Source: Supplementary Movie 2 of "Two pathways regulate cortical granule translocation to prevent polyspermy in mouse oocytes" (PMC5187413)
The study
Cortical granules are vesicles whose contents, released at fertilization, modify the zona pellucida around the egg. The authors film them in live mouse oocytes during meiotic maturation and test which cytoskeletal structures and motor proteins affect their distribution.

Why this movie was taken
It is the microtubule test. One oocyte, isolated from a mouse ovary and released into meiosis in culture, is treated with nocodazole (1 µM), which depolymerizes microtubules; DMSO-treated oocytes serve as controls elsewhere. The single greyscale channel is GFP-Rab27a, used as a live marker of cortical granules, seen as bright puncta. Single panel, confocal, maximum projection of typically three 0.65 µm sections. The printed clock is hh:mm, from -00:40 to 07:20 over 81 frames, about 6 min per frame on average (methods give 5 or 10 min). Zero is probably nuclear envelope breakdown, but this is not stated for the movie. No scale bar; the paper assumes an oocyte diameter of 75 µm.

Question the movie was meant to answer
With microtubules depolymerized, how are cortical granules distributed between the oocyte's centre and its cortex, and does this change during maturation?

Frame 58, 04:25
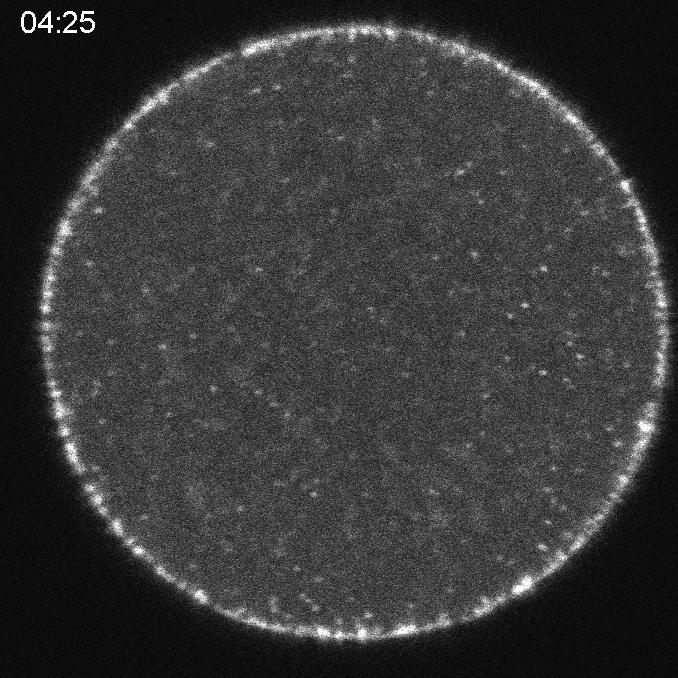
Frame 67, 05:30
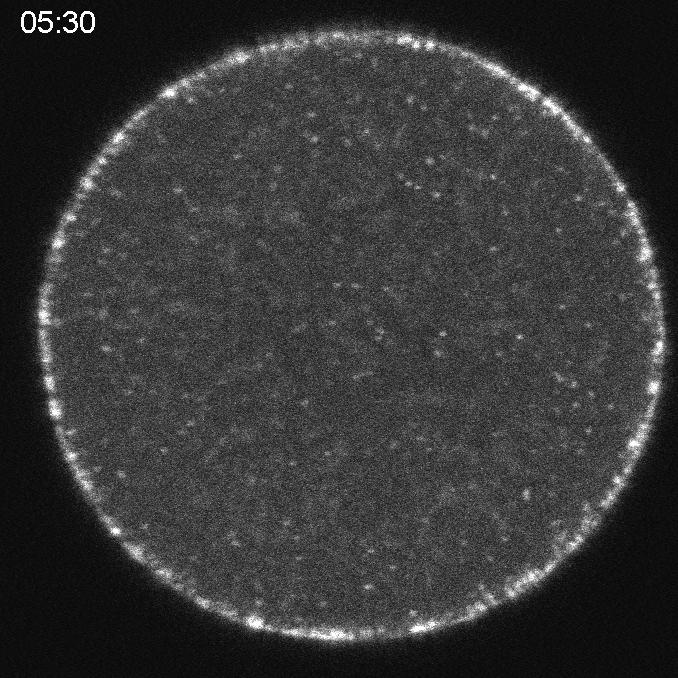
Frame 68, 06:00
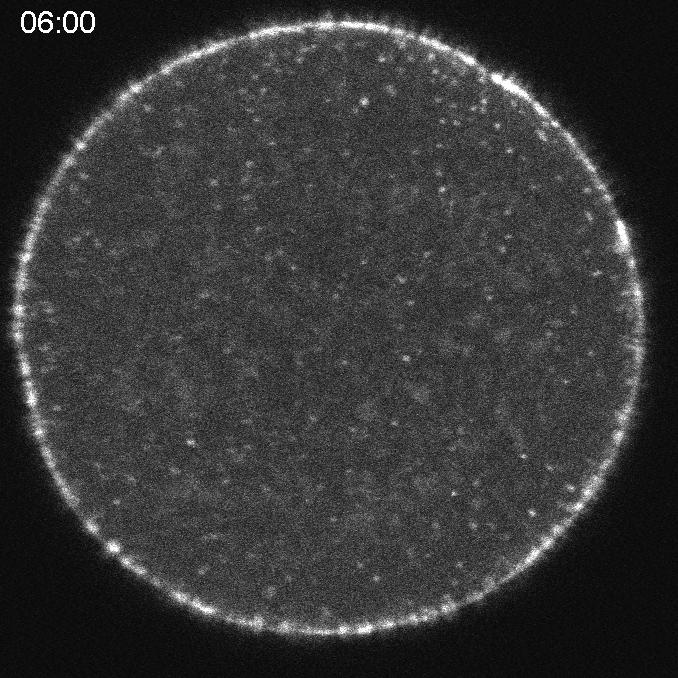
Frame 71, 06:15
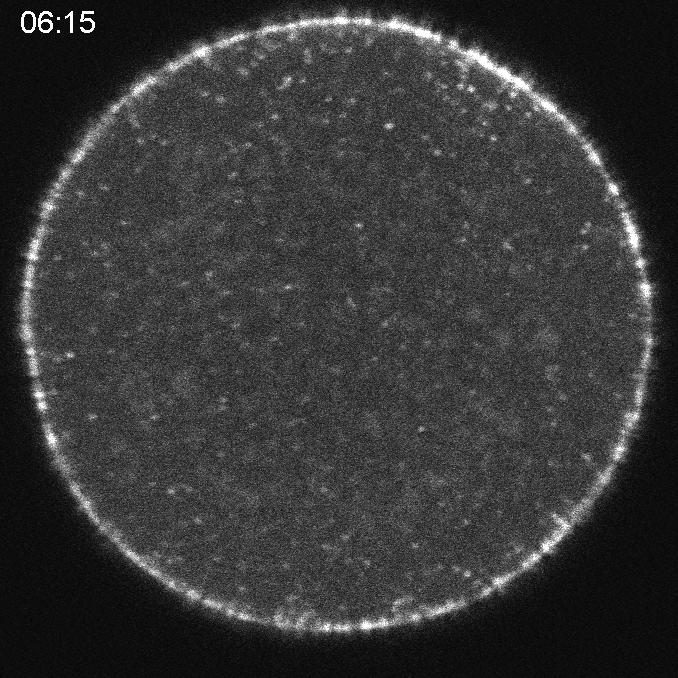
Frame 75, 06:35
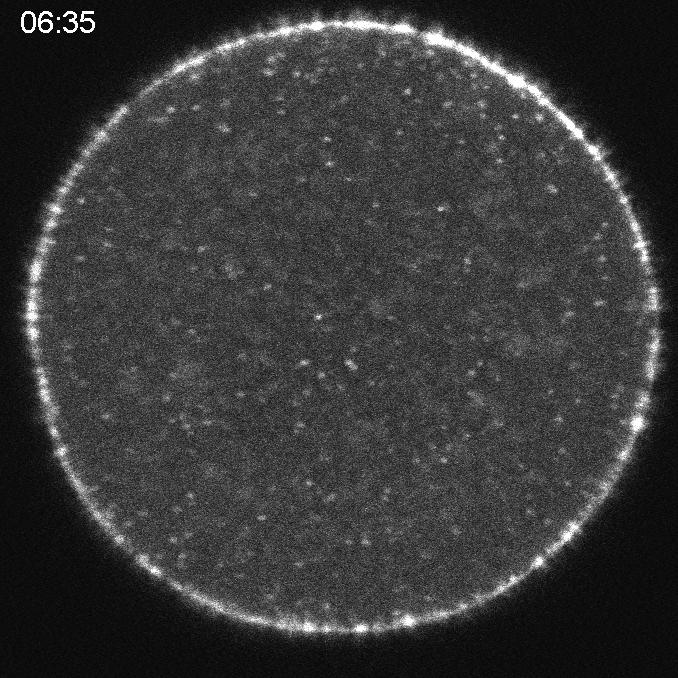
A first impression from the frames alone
The cytoplasm refills with granules late in meiosis I while the rim stays bright. The background leads one to expect granules to move outward and stay there. In this oocyte interior granules fall to about half by 02:45, hold at that level until about 04:25, then return to about their starting number by 07:20. The rim ends well over half again as bright as at the start, so total granule-associated GFP-Rab27a in the section is not conserved. Simple undocking should dim the rim, and simple outward transport should not refill the interior. Inference: older granules keep gaining marker from the soluble pool, new granules or another Rab27a-positive vesicle class appear, or the rim gains marker that is not on docked granules. According to the notes the control oocyte refills too, so microtubule loss is probably not the cause. One cell, a thin section and a 3 µm shift before 06:00 limit the claim.

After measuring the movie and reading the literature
Egg's interior regains granules late, as published
In one mouse egg treated with a microtubule drug, marked granules inside the cell fall to about 58% of their starting number and later return to about 88%; the source paper already plots and names this fall and rise, and most of the late rise here appears in one step across a 30-minute gap in the recording where the field also shifted.

Cortical granules are made inside the mouse oocyte and carried to its surface during maturation. The reader saw that, with microtubules removed, interior granules first fall and then return while the rim stays bright, and asked whether simple outward transport can explain this.

What cannot be tested comes first: this is one nocodazole cell, filmed as a thin projection, with one marker. It cannot tell a new granule from an old one gaining marker, nor measure tilt.

In that cell the counts largely hold. Puncta deeper than 3 µm fall from 272 to 159 per frame and reach 239 at the end, 88% of the start, while the rim rises from 26 to 70 above cytoplasm. Threshold choice and bleaching do not explain it.

The shape differs from the description. After a slow rise, most of the recovery, 179 to 242, falls between frames 67 and 68, where the clock skips 30 minutes and the cell makes its largest move. The rim steps too, and the gain is greatest in one quadrant. A changed section is a likely contributor. Several measurements speak against it being the whole cause: an earlier 16-pixel move gave no rise, frames of equal radius differ in count, and the control has a step of similar size without a large move. A real rise during the gap is possible.

The fall and rise appear in 2 of 5 other movies (control and Rab11aS25N), only beneath the cortex in Fmn2-/-, and not in cytochalasin D or MyoVaLT, where puncta accumulate. The Rab11aS25N cell is not typical of its group mean, which is flat. In the control, the ten-frame average climbs from 135 to 260 by frame 130.

The source paper already reports this. Its third phase is a second rise of interior granules, 'likely due to the generation of new cortical granules', while recruitment to the cortex continues. Fig. 1e,f plot it for 30 cells and Table 1 gives its rate. For this experiment, Fig. 3a shows 13 nocodazole and 13 DMSO cells overlapping, with the nocodazole interior nearly flat to 8 h, so this cell refills more than the average. A later paper describes granule production as continuous until ovulation.

Nothing about the phenomenon is left as new. Open, and untested by movie or paper, is whether late puncta are new granules, older ones gaining marker, another Rab27a class or, in the control after about 10 h, granules leaving a dimming rim. The reader's photoconversion test would address this. Verdict: counts confirmed in one cell, timing not; already in the source paper; low interest.

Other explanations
1. Sampling only. For: simultaneous step and quadrant bias. Against: the measurements listed above, the slow rise before the gap, and the control refill. About 20% as sole cause.
2. Entirely real rise, largely hidden in the 30-min gap. For: the control's own +52 step, no rise at the earlier move, high counts at both radii afterwards. Against: flat 13-cell mean, quadrant bias, simultaneous shift. About 15%.
3. Old granules gain marker (bears on the mechanism, so overlaps the others). For: mRNA-expressed marker and about 10% more soluble signal here. Against: scaled threshold, median amplitude hardly changes here. In the control's last hours amplitude rises from 26 to 36 and soluble signal from 54 to 67, so it may contribute there. About 25% as a contributor.
4. Another Rab27a-positive class. For: about 25% of puncta lack LCA in the paper. Untested; one channel cannot tell.
5. Return from the rim. Against: the rim rises in this cell. For, in the control only: its rim falls from about 70 to 32 late, though shape also changes at polar body extrusion.
6. Microtubule loss as cause. Against: the control cell refills more and Fig. 3a shows no nocodazole excess.

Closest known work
PMC5187413 (source paper; opened): same phenomenon, marker and explanation. It gives population means to about 8.5 h and no direct test of new synthesis against marker gain. What is left as new: nothing about the phenomenon; only the step-like shape in this single cell, which may be a sampling effect.
PMC6310882 (opened in passages): says cortical granule production in mammalian oocytes is continuous and newly made granules move to the cortex until ovulation, citing Ducibella 1994. Same principle; no time course of interior counts in the passages read.
PMC5293279, PMC4534440 and PMC10284390 (opening of abstract only, not opened): related to granule localization, exocytosis or translocation; no interior refill in the openings read.

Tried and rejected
Threshold drift with rising expression: scaled and raw thresholds agree. Bleaching: cytoplasm does not dim. Apparent radius alone: radius-matched frames differ. Any stage move as a cause of steps: the 16 px move at frames 39-40 gave no rise. Smooth refill from 04:25: not seen; a slow rise, then a step. My earlier statement that the control rises without a step is withdrawn: tested frame by frame to frame 130 it has a +52 step near frame 119, although its ten-frame blocks climb over several blocks (135, 139, 163, 192, 184, 189, 206, 260). Microtubule-specific effect: not supported. Not testable: whole-cell conservation, tilt, new granules against old. Puncta near the rim merge in 2D.

